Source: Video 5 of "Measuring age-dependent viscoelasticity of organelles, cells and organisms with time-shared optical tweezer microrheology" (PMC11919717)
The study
The authors use optical tweezers to move microspheres inside living material and measure its stiffness and viscosity. Samples include protein condensates, C. elegans intestine and isolated zebrafish progenitor cells, taken from embryos 4 h after fertilization that had been injected with 1 µm microspheres.

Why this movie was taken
To measure inside the nucleus, a microsphere is pushed against it by the optical trap at constant force (about 100-150 pN) so that it enters. This movie is a control for the state of the nucleus in that procedure. Left panel, blue: Hoechst 33342, which labels nuclear DNA. Right panel, green: nuclear-localized, soluble GFP. Both panels appear to show the same field. There is no bright-field panel, and the microsphere is not labelled in the frames. The caption does not say at which frame insertion happens. Printed clock 0.0 to 50.4, probably seconds (unit not stated for this movie), 73 frames, about 0.7 per frame. Scale bar 10 µm.

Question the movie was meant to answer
How are nuclear DNA and soluble nuclear GFP distributed in a cell subjected to microsphere insertion, and does this change over time?

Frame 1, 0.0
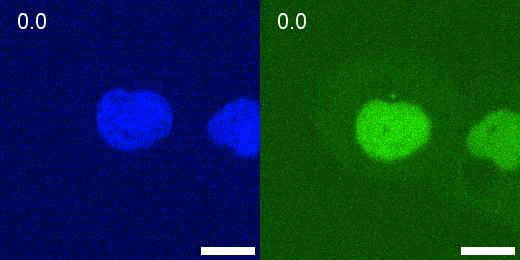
These are probably nuclei of zebrafish progenitor cells, each enclosed by a double membrane backed by a lamina. Hoechst marks the chromatin, which is too large to escape easily. The nuclear GFP is soluble: importins carry it in through the pores, and it stays concentrated only while import outpaces leakage and the envelope is sealed. The pair therefore tests whether pushing a 1 µm bead in with 100-150 pN displaces chromatin or tears the barrier; a large tear should spill GFP into the cytoplasm within seconds to minutes.

At the start the barrier is holding. GFP fills the roughly 14 µm central nucleus and ends sharply, with an outline similar to that of the DNA; the two channels are offset by about 2 µm in both nuclei, probably misregistration. The surrounding cytoplasm carries only a faint haze. Small GFP-poor spots in both nuclei may be nucleoli or other dense bodies that exclude it. The partly visible neighbour holds less GFP, perhaps from uneven expression or focal position.

The central nucleus has a shallow notch, roughly half a micrometre deep, with a tiny GFP-channel spot just outside it. This could be a bead indenting the envelope, but the spot's identity is unknown. Lobing could also be innate: nuclei of rapidly cleaving embryos can reassemble from separate chromosome-containing vesicles, and the neighbour is irregular too.

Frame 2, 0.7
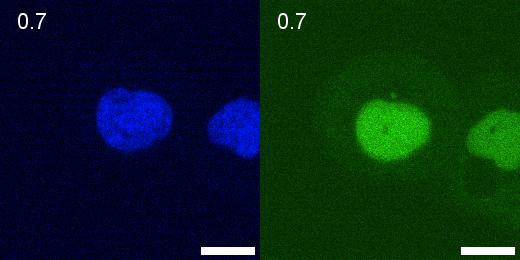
The envelope still holds its GFP, and neither nucleus visibly changes shape over this 0.7 interval. The cytoplasmic haze stands out better, but the signal also drops in empty regions of both channels, so this is an offset or illumination change rather than leakage. GFP pouring through a tear could diffuse several micrometres in this time if the clock is in seconds, probably giving a plume beside the notch; none appears.

The haze now outlines a cell about 27 µm across with its nucleus off-centre. Its cytoplasmic GFP is probably protein not yet imported or slowly leaking through pores. Beside the neighbouring nucleus, a rounded region excludes GFP, possibly a yolk platelet or vacuole.

The Hoechst-stained DNA looks more mottled, consistent with denser and looser chromatin, but the lower signal and noise prevent reading this as rearrangement. The notch and outside spot stay put, giving no sign of a bead advancing.

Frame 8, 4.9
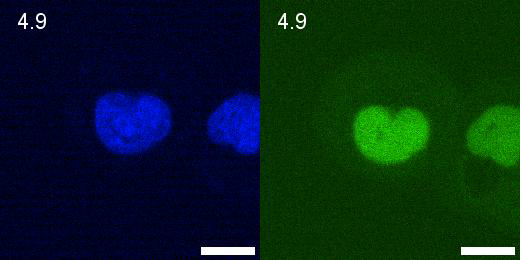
The central nucleus is now being deeply indented, most likely by the bead under the trap. Through 4.2 its upper border flattened slightly while the small spot stayed outside; by 4.9 that border has folded about 2.5-3 µm inward beneath the spot's former position, and the spot is no longer visible there. The spot was therefore probably the bead, or material moving with it, although neither is labelled. The earlier shallow notch was probably ordinary lobing, since it faded before this fold formed.

The nucleus yields locally: it barely shifts as a whole, and the neighbour has no comparable fold. Embryonic nuclei generally have little lamin A, which may make this one easy to bend. The fold is wider than a 1 µm bead, as expected if a tensed envelope drapes around it. Hoechst-stained DNA recedes too, though its notch is less distinct, so chromatin is probably pushed aside. GFP stays sharply bounded with no plume, favouring invagination over a large tear.

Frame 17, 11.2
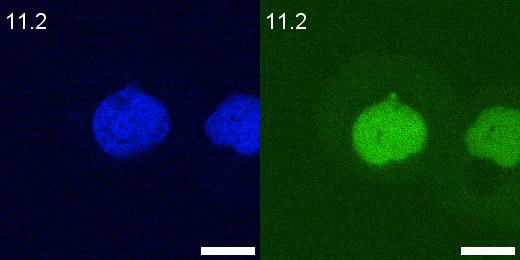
The bead has probably crossed the central nucleus and been pulled back, so it may already have breached the envelope once. The fold reaches about 3 µm by 6.3, then shallows to roughly half that by 7.7, while from 7.0 to 8.4 the spot sits at the tip of an outward tent on the far side. A bead still wrapped in the fold should have drawn it deeper, so the envelope has probably let go of it. In another recording from this study, with the inner nuclear membrane protein Lap2β labelled, the fold likewise collapses as a bright dot shoots across, and the authors place nuclear entry at about that time.

By 9.1 the spot is about 15 µm away, exactly where it was held at the start, as expected if the trap was reset there. The nucleus reaches toward it with a nipple holding GFP and Hoechst-stained chromatin, which persists to 11.2; the bead is probably straining the envelope from inside or sticking to it. The fold's closure may be driven by this pull, but the abandoned far tent also collapses within 0.7, which suggests a largely elastic envelope. Cytoplasmic GFP does not rise, arguing against a large open tear but not a small, plugged or resealed one.

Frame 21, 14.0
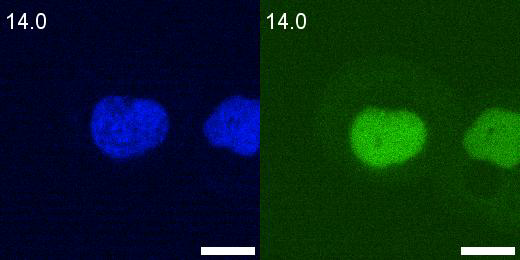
The central nucleus has reversed again: the outward nipple retracts and the same patch of border then moves inward, probably because the trap is pushing the bead back toward it. The nipple is gone from the GFP channel by 11.9, while Hoechst still shows a peak then and loses it by 12.6, a lag expected if the DNA is scanned just before GFP. A faint spot can be made out at the border by 14.0, which favours an active push over simple relaxation to the starting shape, though it barely stands out from the noise.

The two labels yield unequally. Hoechst-stained chromatin forms a notch of about 1.6 µm by 14.0, with a dim wedge beneath it, while the GFP border is only about half a micrometre deep. Chromatin may be pushed aside ahead of a bead lying against or under the envelope, leaving nucleoplasm that soluble GFP can fill; alternatively, the two channels may sample slightly different depths.

GFP stays bright and sharply bounded with no plume, so the envelope survived the outward pull without a lasting large opening.

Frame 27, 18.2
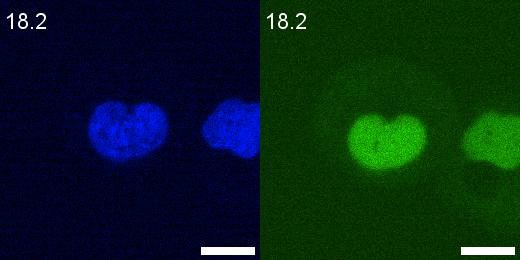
The central nucleus is being pressed in at the same patch of envelope, and the bead is probably doing it: a faint spot becomes clearer at the indented border from 16.1 to 17.5. Hoechst-stained chromatin withdraws gradually, its notch deepening to about 2.2 µm by 16.1 and then holding. The GFP border lags, staying 0.5-0.8 µm deep through 17.5, then reaching about 1.4 µm at 18.2. Because the DNA shows no matching step, a steady push explains the pair better than a sudden rise in force; the late GFP step may be a fold moving into that channel's focal plane, or the envelope finally giving way behind chromatin already displaced.

The whole nucleus is also carried along the push axis by roughly a micrometre and flattens slightly, though the neighbour shifts in the same direction, so drift or cell movement contributes.

GFP remains concentrated and sharply bounded, and the GFP-poor internal body persists, so there is no sign of a large tear. If the bead did cross the nucleus earlier, this new indentation means that it was pulled out again or that envelope is still attached to it.

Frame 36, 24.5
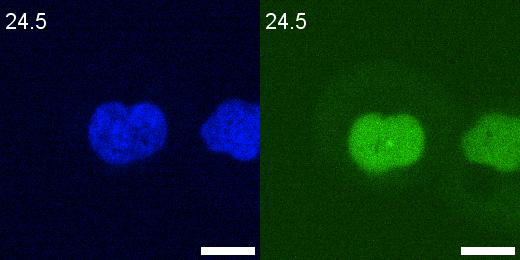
The bead has probably now come free of the envelope inside the central nucleus. The cleft reaches about 2.5 µm at 19.6 with the spot, now much brighter, at its tip. From 20.3 the spot leaves the tip: it travels about 2.5 µm to one side by 21.7, sweeps nearly 6 µm to the other side by 23.8, and is part-way back by 24.5. Such reversals suggest that the trap is steering it through nucleoplasm and chromatin. The cleft does not follow; it shallows to about 1.5 µm by 21.0 and 0.7 µm by 24.5 as the nucleus rounds up. A bead still wrapped in a tight invagination should drag the border along, although a loose pocket or a bead just above or below the nucleus remains possible.

Hoechst-stained chromatin refills much of the cleft, leaving a groove of about 1 µm and no lasting track. Nuclear GFP is only about 3% lower than before the first push. The neighbour shows no net dimming, so bleaching alone does not clearly explain this, but the cytoplasmic haze stays near 8% of the nuclear level. Any entry hole was therefore small, plugged or quickly resealed.

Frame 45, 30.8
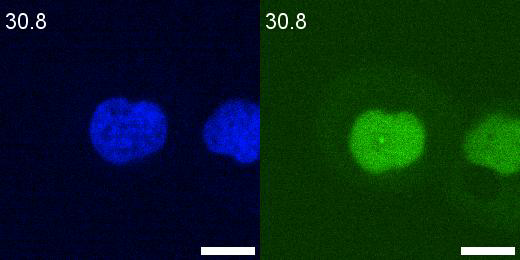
The bead is probably now parked inside the central nucleus while the nucleus finishes relaxing around it. The spot makes one last move of about 1.5 µm by 25.2, then holds within roughly 0.1 µm to 30.8, as expected if the trap is holding it or the surrounding chromatin mesh is confining it. Meanwhile the entry-side border creeps outward by roughly half a micrometre without taking the spot along, which further weakens the idea that a tight membrane pocket encloses it.

This recovery over seconds suggests a viscous component, probably chromatin and nucleoplasm redistributing. It cannot be compared directly with the quick change at 9.1, when the bead was itself moving back. The nucleus now shows a larger cross-section than at the start, by about 5%, so it may have flattened or shifted in focus; the neighbour also changes outline slightly. The remaining notch resembles the starting lobing and need not be damage.

Hoechst-stained chromatin keeps filling the groove and shows no void at the bead that stands out from its ordinary mottling. GFP stays concentrated and sharply bounded, with no cytoplasmic rise about 10 after the bead came free, so a lasting large leak is unlikely.

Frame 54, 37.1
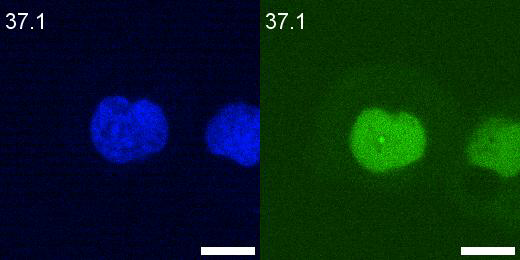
The central nucleus seems to be settling back into a two-lobed shape around a stationary bead, while its cell begins to bleb. From about 34.3 the faint cytoplasmic GFP outlines a rounded bulge on one flank of the cell, away from the entry side, standing about 3 µm out by 37.1. Zebrafish mesendoderm progenitors normally form blebs as they move (PMC2994655), so this may be spontaneous; whether the bead procedure provoked it cannot be told. The bulge holds no more GFP than the rest of the cytoplasm, so it is not a nuclear leak.

The spot stays at the same interior position, still consistent with trapping or confinement by chromatin, while the notch sharpens slightly and one lobe rises by a few tenths of a micrometre. Because the notch changes without the spot moving, the bead is probably not pulling on it. The neighbour also shifts and changes outline, so cell movement or a new focal plane could contribute.

Hoechst-stained chromatin no longer keeps filling the groove: the cleft is clearer again, with a dim patch beneath the adjoining lobe, perhaps locally sparse chromatin or an envelope fold.

GFP remains sharply confined, with no cytoplasmic rise about 17 after the bead came free and little further dimming in either nucleus.

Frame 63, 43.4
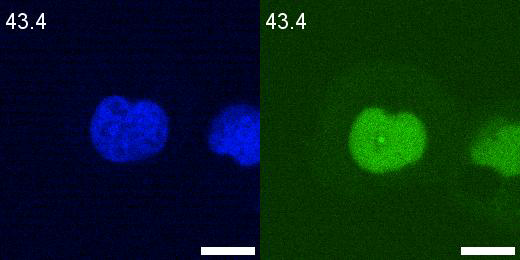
The central nucleus has nearly reached a steady state, carrying what is probably the inserted bead without further distortion, even as its cell keeps blebbing. The bleb's leading side moves around the cell edge, toward the flank opposite the entry site, without visibly indenting the nucleus. The spot holds its interior position through 43.4 while the two-lobed outline barely changes, apart from a slightly crisper notch, so most shape recovery visible at this resolution seems to be over.

Hoechst shows the dim patch beneath one lobe as a rounded, chromatin-poor pocket about 2 µm wide. A similarly dim area lay under this lobe before the first push, and other patches in the nucleus are equally dim, so it is probably ordinary chromatin mottling rather than a product of insertion. After allowing for the channel offset, GFP is undiminished there, as expected for nucleoplasm open to soluble protein, which weakens the envelope-fold alternative. It lies away from the spot, so it is not a void around the bead.

The neighbouring nucleus recedes by roughly 0.5-0.8 µm while the central one stays put, suggesting independent movement or rotation rather than stage drift. GFP remains sharply confined about 23 after the bead came free, so the barrier still holds.

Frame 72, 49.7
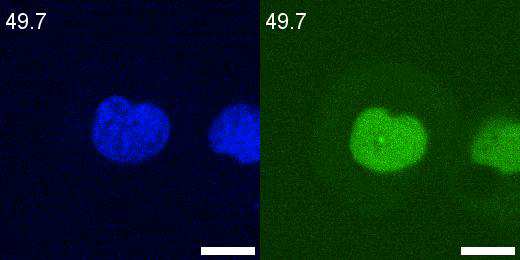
The central nucleus is at a near-steady state: its barrier still works about 29 after the bead came free, with GFP concentrated inside, its edge sharp and no cytoplasmic rise. A small leak balanced by importin-driven import would look the same, so the result rules out a large lasting hole rather than any damage.

The cell itself is more active. Its bleb spreads along the cell edge to the flank opposite the entry site, where it stands about 4-5 µm out by 46.9. The nearby nucleus is not visibly reshaped, and the bulge holds only faint GFP.

The nucleus creeps sideways by roughly 0.2 µm while the spot stays put within about 0.1 µm. A bead confined only by chromatin should ride along, so this slightly favours the trap holding it, although the shift is close to the measurement limit. The notch fluctuates by a few tenths of a micrometre with no net change.

Hoechst-stained chromatin stays mottled, and the chromatin-poor pocket persists while flickering, perhaps through noise or small focus changes. The neighbour's border facing its GFP-excluding region also recedes by about half a micrometre without any apparent bead contact, so outline changes this small cannot be attributed to insertion.

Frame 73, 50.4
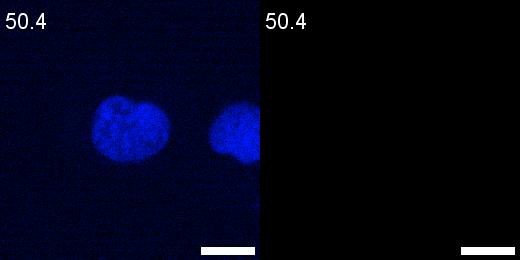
The central nucleus keeps its two-lobed shape, and its Hoechst-stained chromatin stays mottled and contained, with the chromatin-poor pocket still under one lobe, within the flicker seen earlier. The GFP has not escaped or been destroyed: its signal is absent everywhere, including the untouched neighbour and the background haze, so the recording probably ended before this channel was scanned. That fits the earlier sign that Hoechst is scanned just before GFP. The barrier and the spot's position can therefore be judged only to 49.7.

Over the whole movie, the nucleus deformed strongly, largely recovered, and kept both DNA and soluble GFP concentrated inside, for about 43 after the bead's probable first crossing and about 29 after it came free inside. This argues against a lasting large rupture. It cannot exclude a brief or plugged hole, and because the bead is unlabelled, its entry remains an inference from the spot.

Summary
The nuclear envelope and pores keep chromatin and imported GFP inside the nucleus, so the two labels report whether a bead pushed in by the trap displaces DNA or breaches the barrier. An unlabelled spot in the GFP channel is probably the bead; a similar dot is pushed into a nucleus in another recording from this study. By 4.9 the central nucleus folded inward beneath it, to about 3 µm by 6.3. From 7.0 to 8.4 the spot tented the far border outward while the fold halved, which suggests that the bead had slipped through the envelope a first time. By 9.1 the spot was back at its starting position, drawing out a nipple on the entry side, probably because the trap was reset. A second push displaced chromatin gradually from about 14.0 and made a cleft about 2.5 µm deep by 19.6. From 20.3 the spot left the cleft and moved several micrometres to either side while the border relaxed, suggesting that the bead was now free inside. The nucleus recovered over the next seconds (if the clock is in seconds) and settled into a two-lobed shape. From about 34 its cell formed a bleb that moved round the cell edge without visibly reshaping the nucleus. GFP stayed concentrated inside until its last image at 49.7.

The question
Partly answered. Hoechst-stained DNA is mottled and fills the nucleus at the start and end. It is displaced during pushing (4.9-7.0, 14.0-20.3), drawn into the nipple (9.1-11.2), and largely refills the cleft afterwards (24.5), leaving no void that stands out from its ordinary mottling. Soluble GFP fills the nucleus apart from small dark bodies. The faint cytoplasmic haze stays near 8% of the nuclear level throughout, with no rise after either probable crossing. Nuclear GFP falls by only about 4% after the first push begins; the neighbour shows no steady dimming, so bleaching, a changing section or a slight loss cannot be separated. A lasting large rupture is therefore unlikely, but a brief, plugged or small leak is not excluded. Entry itself is inferred, and the blank GFP panel at 50.4 is uninformative.

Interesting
First, the bead may have entered twice. The first fold collapses as the spot crosses, yet the envelope folds again when the push resumes, so the bead was either pulled back out or still attached to membrane. Confidence is moderate, because neither bead nor envelope is labelled. Imaging both at higher speed in three dimensions would decide.

Second, the far tent collapses within 0.7 at 9.1, but the cleft takes seconds to relax after 20.3. An elastic envelope and a slower interior could explain this; in isolated nuclei chromatin dominates the force response at small extensions (PMC5973264). Confidence is low to moderate, because the bead was moving in both cases and focus may have shifted. Repeated calibrated pushes with lamin levels or chromatin compaction altered would test it.

Third, chromatin and GFP yield unequally during the second push: the DNA notch is about 1.6 µm deep at 14.0 when the GFP border is only half a micrometre deep. Chromatin may be pushed aside ahead of a bead beneath the envelope, leaving nucleoplasm behind. Confidence is low, since the channels may differ in depth and are scanned in turn. Registered, simultaneous z-stacks with labelled envelope and bead would test it.

